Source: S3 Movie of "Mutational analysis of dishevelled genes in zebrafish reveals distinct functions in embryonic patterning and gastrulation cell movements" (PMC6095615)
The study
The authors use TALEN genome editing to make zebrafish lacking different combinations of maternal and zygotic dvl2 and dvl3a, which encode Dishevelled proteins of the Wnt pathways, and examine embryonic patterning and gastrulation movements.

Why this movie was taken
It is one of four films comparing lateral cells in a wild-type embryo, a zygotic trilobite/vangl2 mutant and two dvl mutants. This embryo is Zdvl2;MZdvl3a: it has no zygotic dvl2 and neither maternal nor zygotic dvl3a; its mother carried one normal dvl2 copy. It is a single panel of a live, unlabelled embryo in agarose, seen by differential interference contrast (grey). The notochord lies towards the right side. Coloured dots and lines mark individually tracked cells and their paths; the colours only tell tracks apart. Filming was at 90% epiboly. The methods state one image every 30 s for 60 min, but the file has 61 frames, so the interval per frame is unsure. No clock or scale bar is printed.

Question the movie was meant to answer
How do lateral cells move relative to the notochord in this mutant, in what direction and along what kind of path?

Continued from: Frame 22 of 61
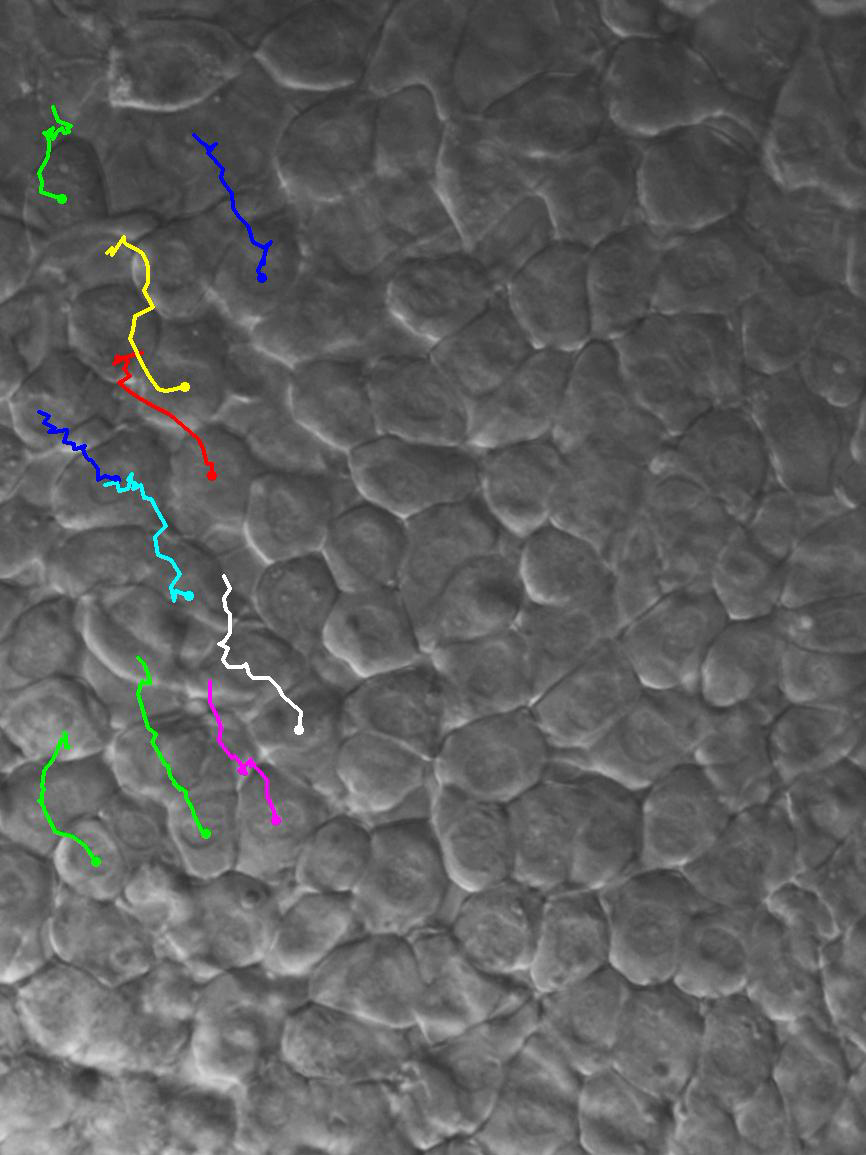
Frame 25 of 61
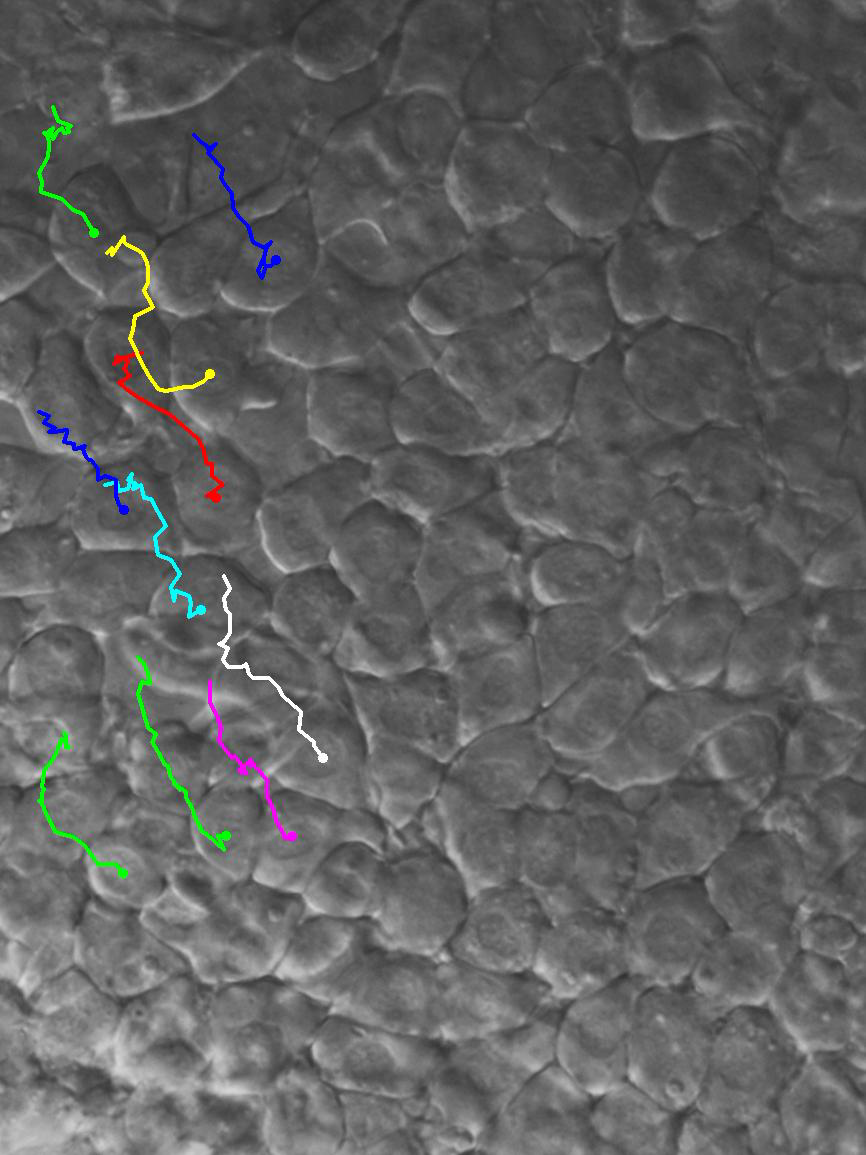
All ten tracked cells now gain ground toward the notochord, yet they still do not share a path, so medial bias is present but poorly enforced. The uppermost cell makes the largest advance, on a steep oblique course, while its two nearest tracked neighbours move medially and partly back along the axis. Two cells in the middle of the group make hardly any medial progress and travel mainly along the axis. In the lower group, the most lateral cell keeps its medial heading, and the middle cell briefly reverses along the axis before ending up more medial.

Many untracked cells, including some nearer the notochord, also shift medially by about half as much as the fastest tracked cells. Shared drift or tissue flow could therefore account for the weakest gains; the uppermost and most lateral lower cells clearly exceed it. Residual Dishevelled is probably enough to bias migration but not to hold neighbours to a common heading, and the cells still show no shared mediolateral elongation.

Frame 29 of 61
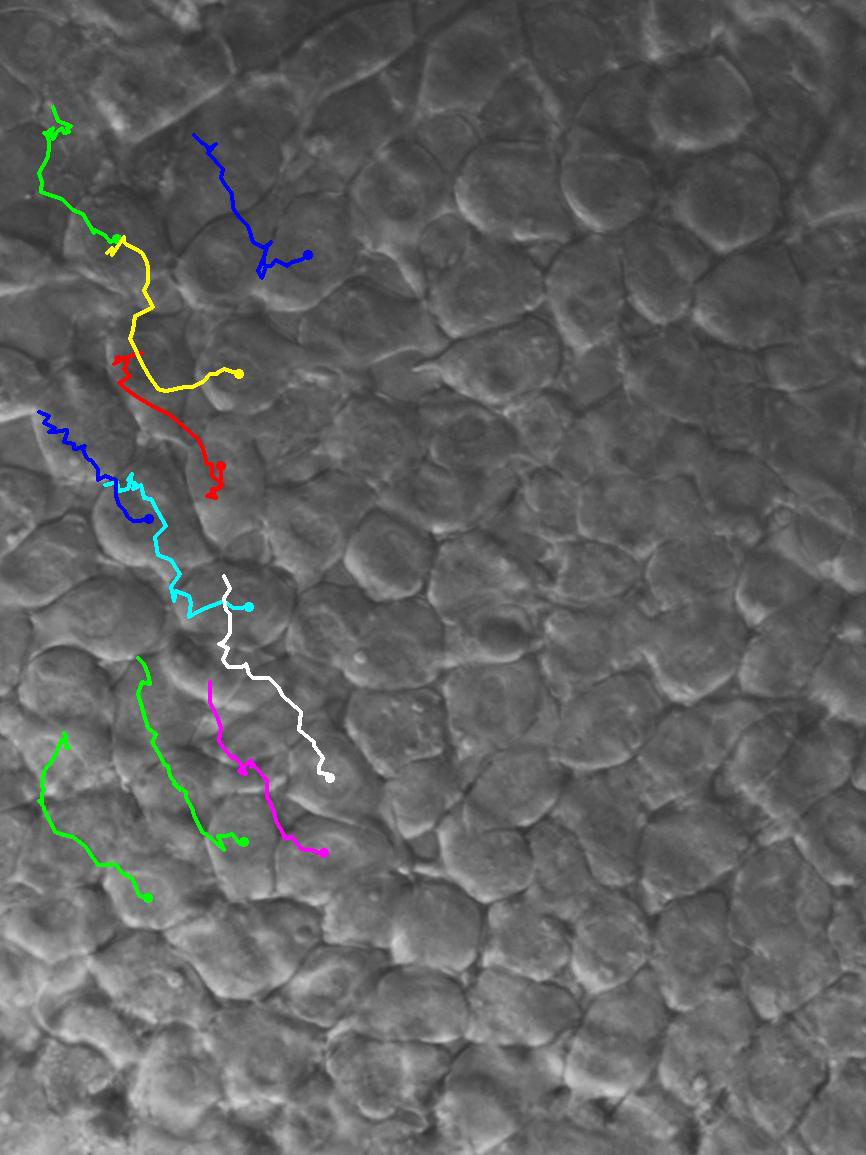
The lateral cells now share a heading more closely, with eight of the ten tracked cells moving mainly or substantially toward the notochord. Two cells in the upper half that had started turning back along the axis straighten onto nearly mediolateral courses, and their bodies move with their markers. A mid-group cell that had meandered shows the largest marker gain, mostly early, but its body advances only about a third as far. The lower medial cell and its lateral neighbour also bend medially, so my statement that neighbours cannot hold a common heading was too strong, at least over short bouts.

Two cells remain off course. One of the lower group travels mostly along the axis. Another, in the middle, appears to double back along it late, but its body does not follow and keeps edging medially. The cell is long along the axis here, so the mark, probably placed on the nucleus, has shifted inside it.

Untracked cells nearer the notochord also shift medially, about half as far as the faster tracked cells, so drift or shared flow still inflates these gains. Cell bodies remain rounded, or in places elongated along the axis, suggesting that medial migration can occur here without clear mediolateral alignment.

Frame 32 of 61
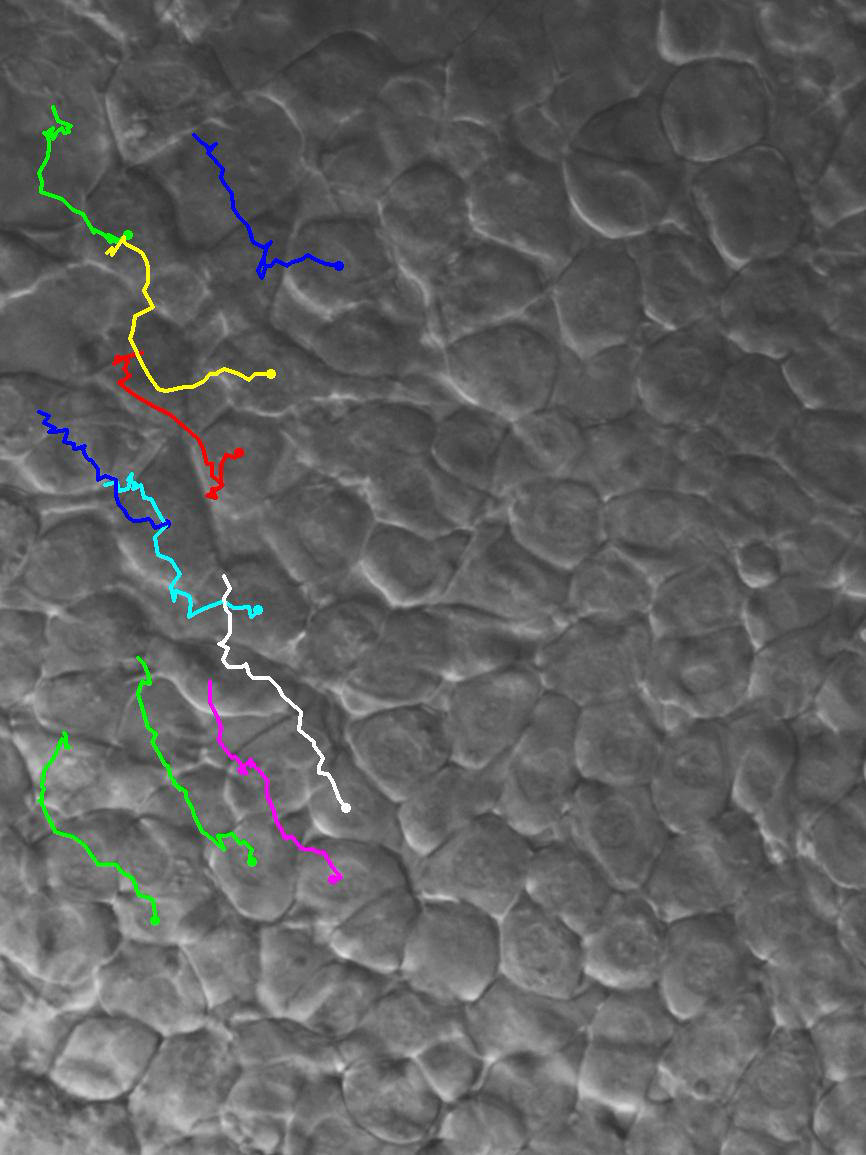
The shared medial heading does not last. All ten tracked cells end slightly closer to the notochord, but the group splits by position. In the upper half, the two medial cells advance on almost directly mediolateral courses, making the largest medial gains. The four lower cells bend back into travel mainly along the axis, and the lower medial one takes a small lateral step at the end.

At least one untracked cell just beyond the lower group shifts along the axis with it, so local tissue flow probably carries part of this turn. Flow must then differ between the two halves, or the upper medial cells must add migration of their own. In the mid-group cell whose marker doubled back, the mark continues against the others before turning medially, but the cell body only edges toward the notochord. That reversal is therefore more likely a shift of the nucleus or mark within a long cell than backward migration.

The tracked group spreads along the axis, which could be local extension or simply diverging headings. One lower cell is clearly longer along the axis, so medial intercalation by aligned cells is not evident.

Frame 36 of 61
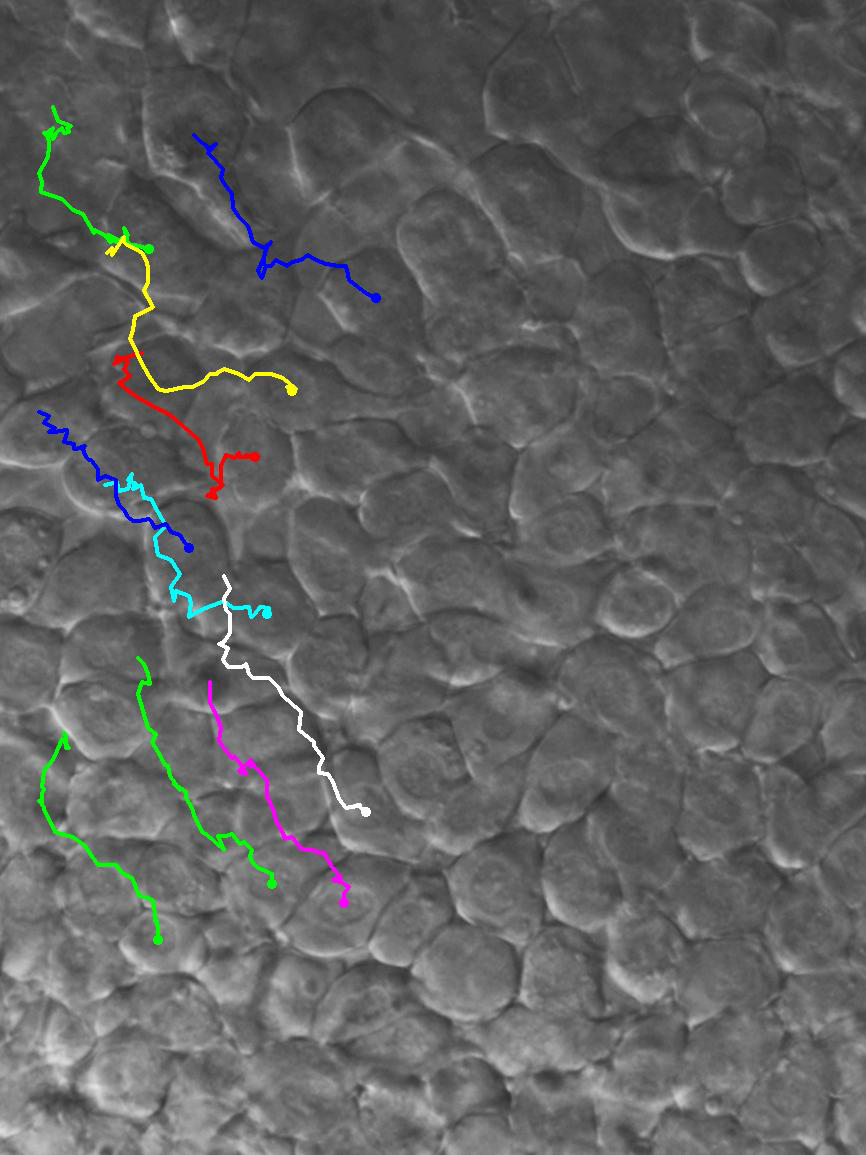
All ten tracked cells again end closer to the notochord, but much of the gain is probably shared movement. Large untracked round cells just medial to the lower group shift medially and along the axis by about as much as the tracked cells there, so tissue flow or embryo drift could carry most of that group's advance. The most lateral lower cell travels almost entirely along the axis.

The upper medial cell clearly outpaces this, making the largest gain as its nearly mediolateral course bends obliquely. The mid-group cell that doubled back now heads almost directly medially, while the cell below it barely advances. The medial cell of the lower group takes one quick medial step, then nearly stalls. Such bursts and pauses suggest intermittent directional migration, possibly because residual Dishevelled sustains polarity poorly.

The lower cell I called longer along the axis now looks rounder, so that shape was transient or partly a focus effect; no shared mediolateral alignment replaces it.

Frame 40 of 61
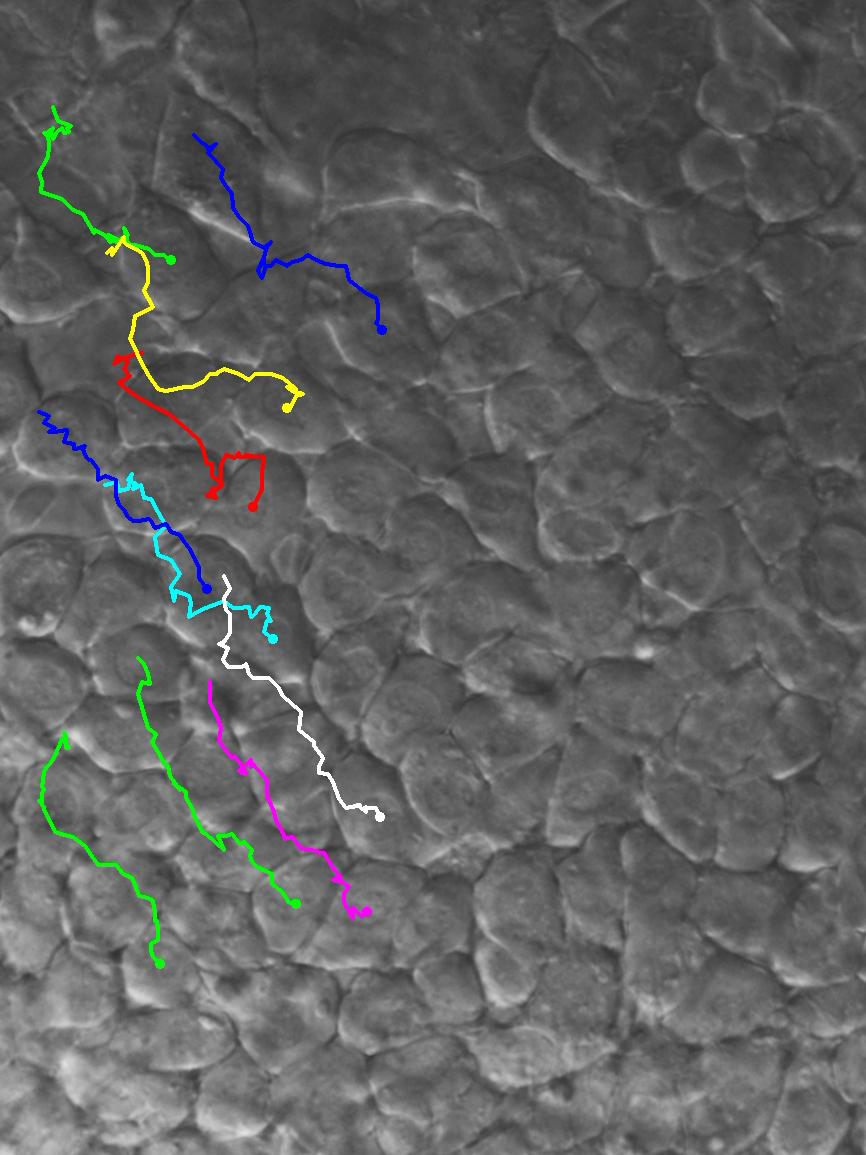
The medial bias now switches places: apart from the uppermost cell, which keeps a medial course, cells in the upper and middle parts of the tracked group turn mostly along the axis, while three of the four lower cells regain a medial heading. The upper medial cell, previously the fastest converger, bends into travel along the axis, and its tracked neighbour toward the middle of the group takes a short medial step, then turns back. In the mid-group cell whose marker had doubled back, the mark makes the largest move, a run along the axis that undoes that reversal. The body moves the same way but only about half as far, so part of this is again the nucleus or mark shifting within the cell. The most lateral lower cell gains almost nothing medially, sidestepping laterally and returning.

Untracked cells medial to the upper group shift farther medially than the two cells that turned off course. Those cells are lagging behind the surrounding tissue, which passive drift alone would not explain. Cells probably polarize in temporary bouts, as expected if residual Dishevelled cannot stabilise direction. No common mediolateral elongation appears.

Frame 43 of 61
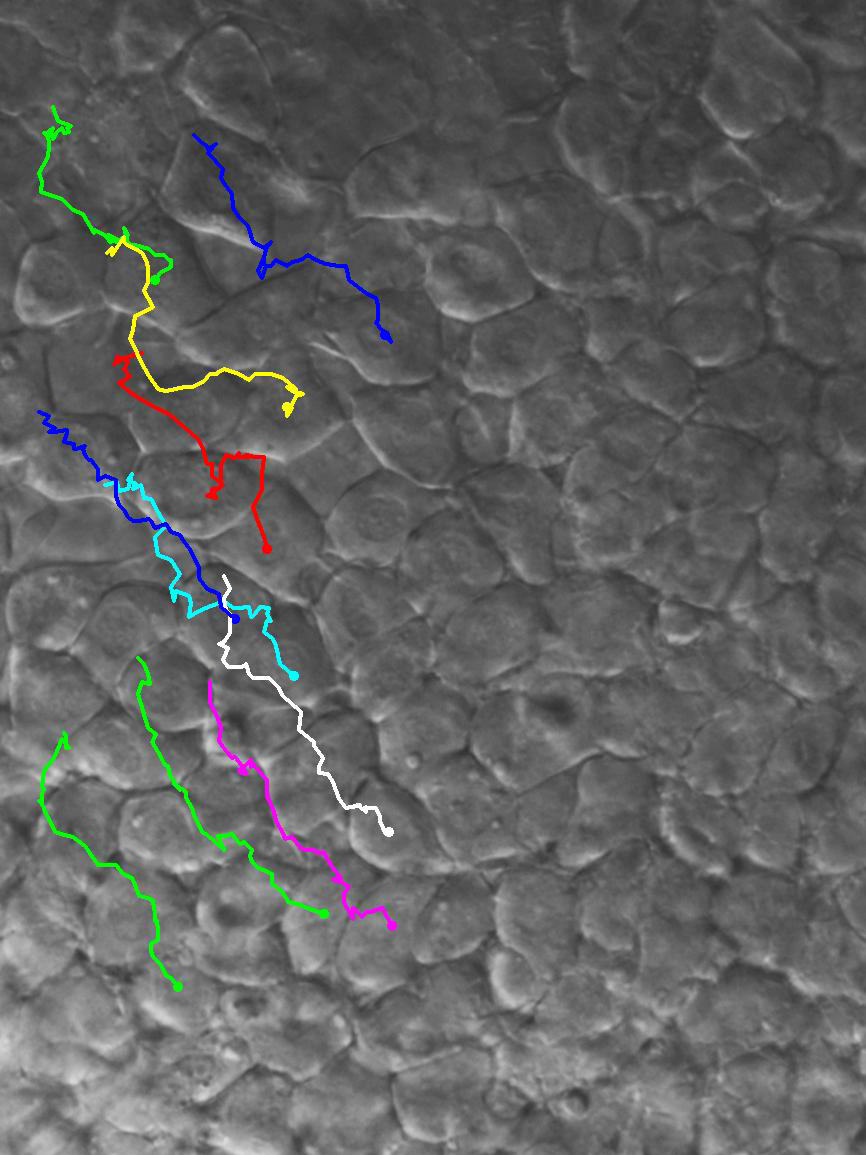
The medial bias stays patchy: the lower and middle cells converge while the upper cells stall. The middle and medial cells of the lower group move mainly toward the notochord, and the most lateral one resumes an oblique medial course, so its earlier sidestep was brief. Two cells in the middle of the group also gain ground, on oblique courses that run as far or farther along the axis. In contrast, the uppermost cell slides along the axis and loses its medial heading, its marker slipping laterally more than its body does, and its two nearest tracked neighbours make small excursions and return almost to where they were.

The mid-group cell whose marker doubled back is among the fastest movers, with a run mostly along the axis; its body outpaces the surrounding tissue in that direction, so it really is moving. It can therefore sustain a heading, just not a medial one. This probably reflects motility that is intact but poorly oriented by residual Dishevelled, although local flow could contribute.

Uniform drift cannot explain both a stalled upper group and an advancing lower one. A focal shift changes many outlines, so the apparent widening of a few upper cells is not good evidence for mediolateral elongation.

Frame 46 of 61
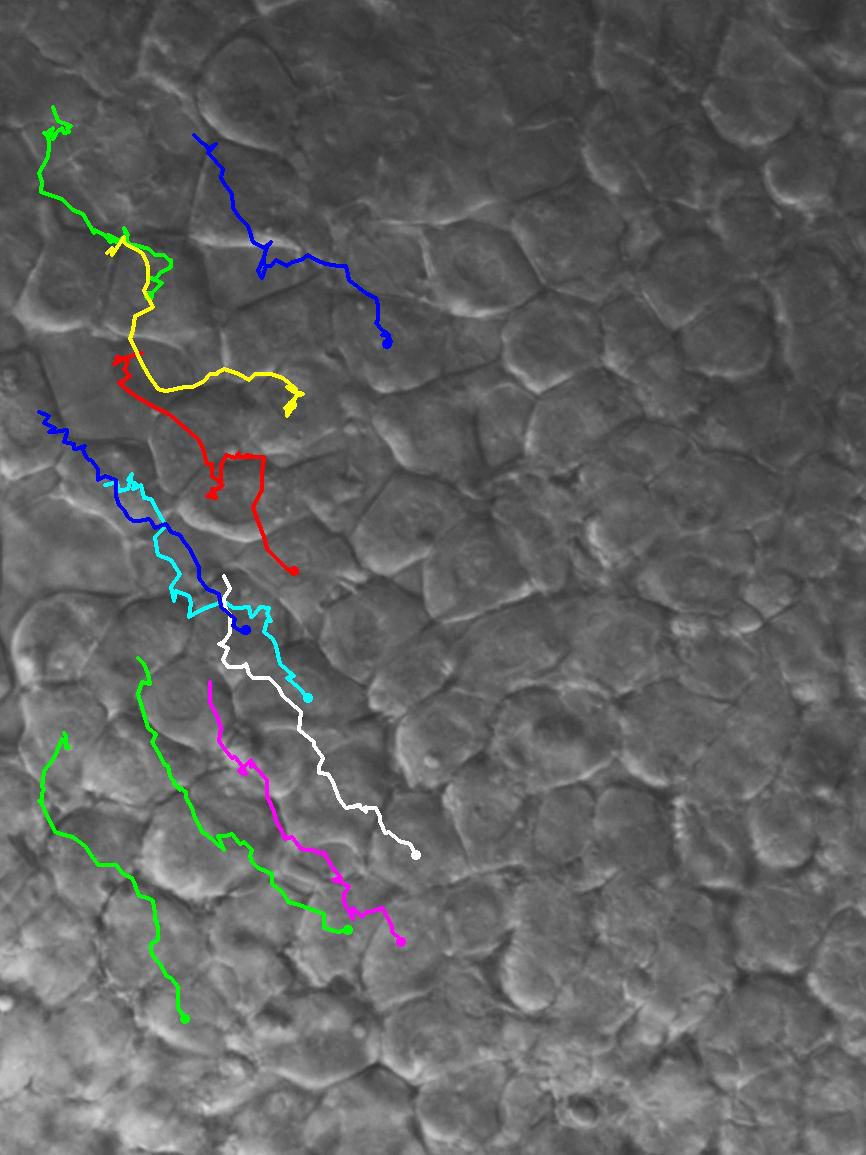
The medial bias persists in the middle and lower groups but is absent among the upper cells. The mid-group cell that had been running along the axis turns onto an oblique medial course, so that heading was temporary. It and the medial lower cell make the largest medial gains. The middle lower cell first steps along the axis, then moves medially, whereas its most lateral neighbour stays mostly axial.

All three upper cells have lost their medial advance. The upper medial cell barely moves, its neighbour toward the middle of the group only jitters about the same spot, and the uppermost cell zigzags along the axis with no medial gain. The tissue beside them still shifts medially, so these cells lag behind it.

A smooth untracked cell lateral to the middle lower cell appears to enlarge and shifts by a similar amount. It may be rounding for mitosis, though focus could explain the change; either way, its movement suggests that shared flow or drift carries much of the lower group's gain. Residual Dishevelled probably still permits medial turns without sustaining them everywhere.

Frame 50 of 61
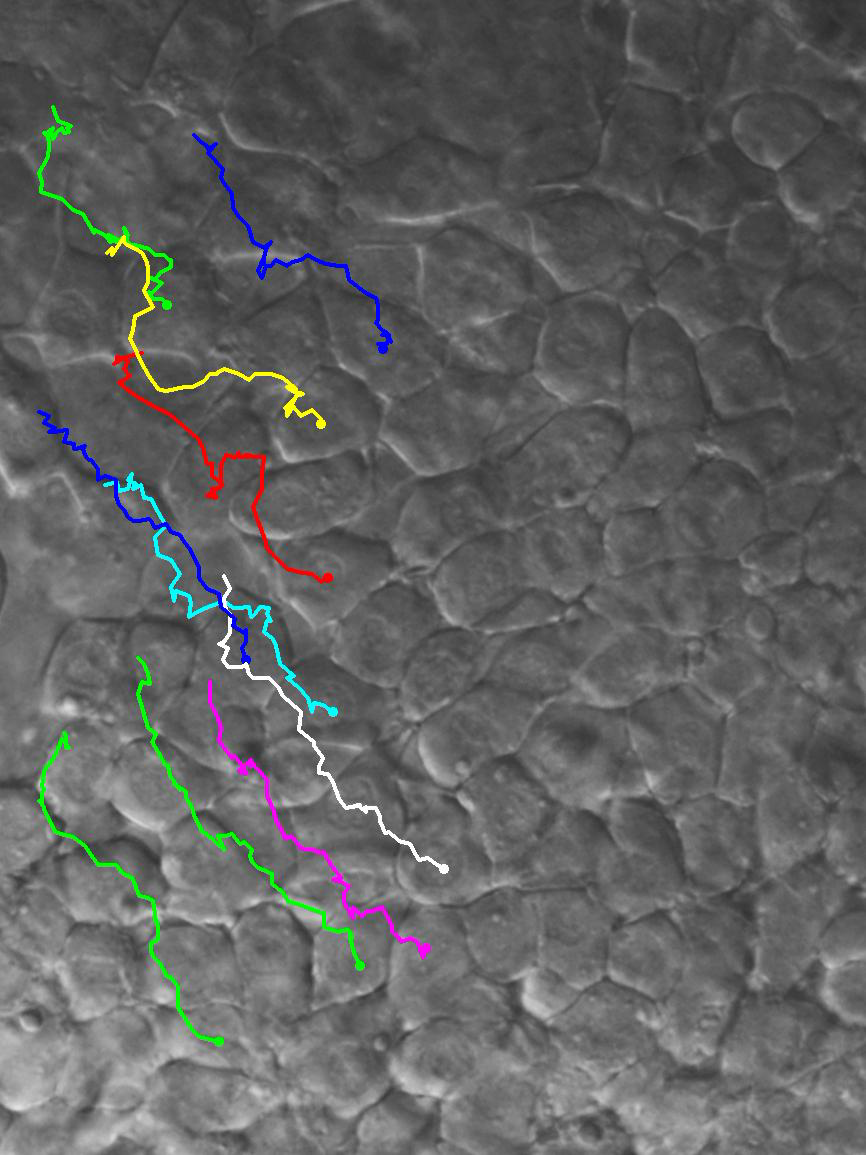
The lateral cells regain a medial heading across much of the group, but individual cells still trade courses. The upper neighbour that had been jittering sets off again and makes one of the largest medial gains, on an oblique path. The mid-group cell that had run along the axis gains slightly more, almost straight toward the notochord. The upper medial cell still only jitters, and the most lateral cell of the middle group travels along the axis without gaining any ground.

The lower cells swap roles: the most lateral one turns from its axial run to a medial course, while its middle neighbour bends along the axis. Untracked cells nearer the notochord shift medially about half as far as the leading tracked cells, so shared flow or drift contributes, but it cannot explain these opposite turns.

The smooth cell I suspected of entering mitosis shows no furrow and looks polygonal, so focus probably explained its enlargement. Residual Dishevelled may allow directed migration while leaving each cell's heading unstable.

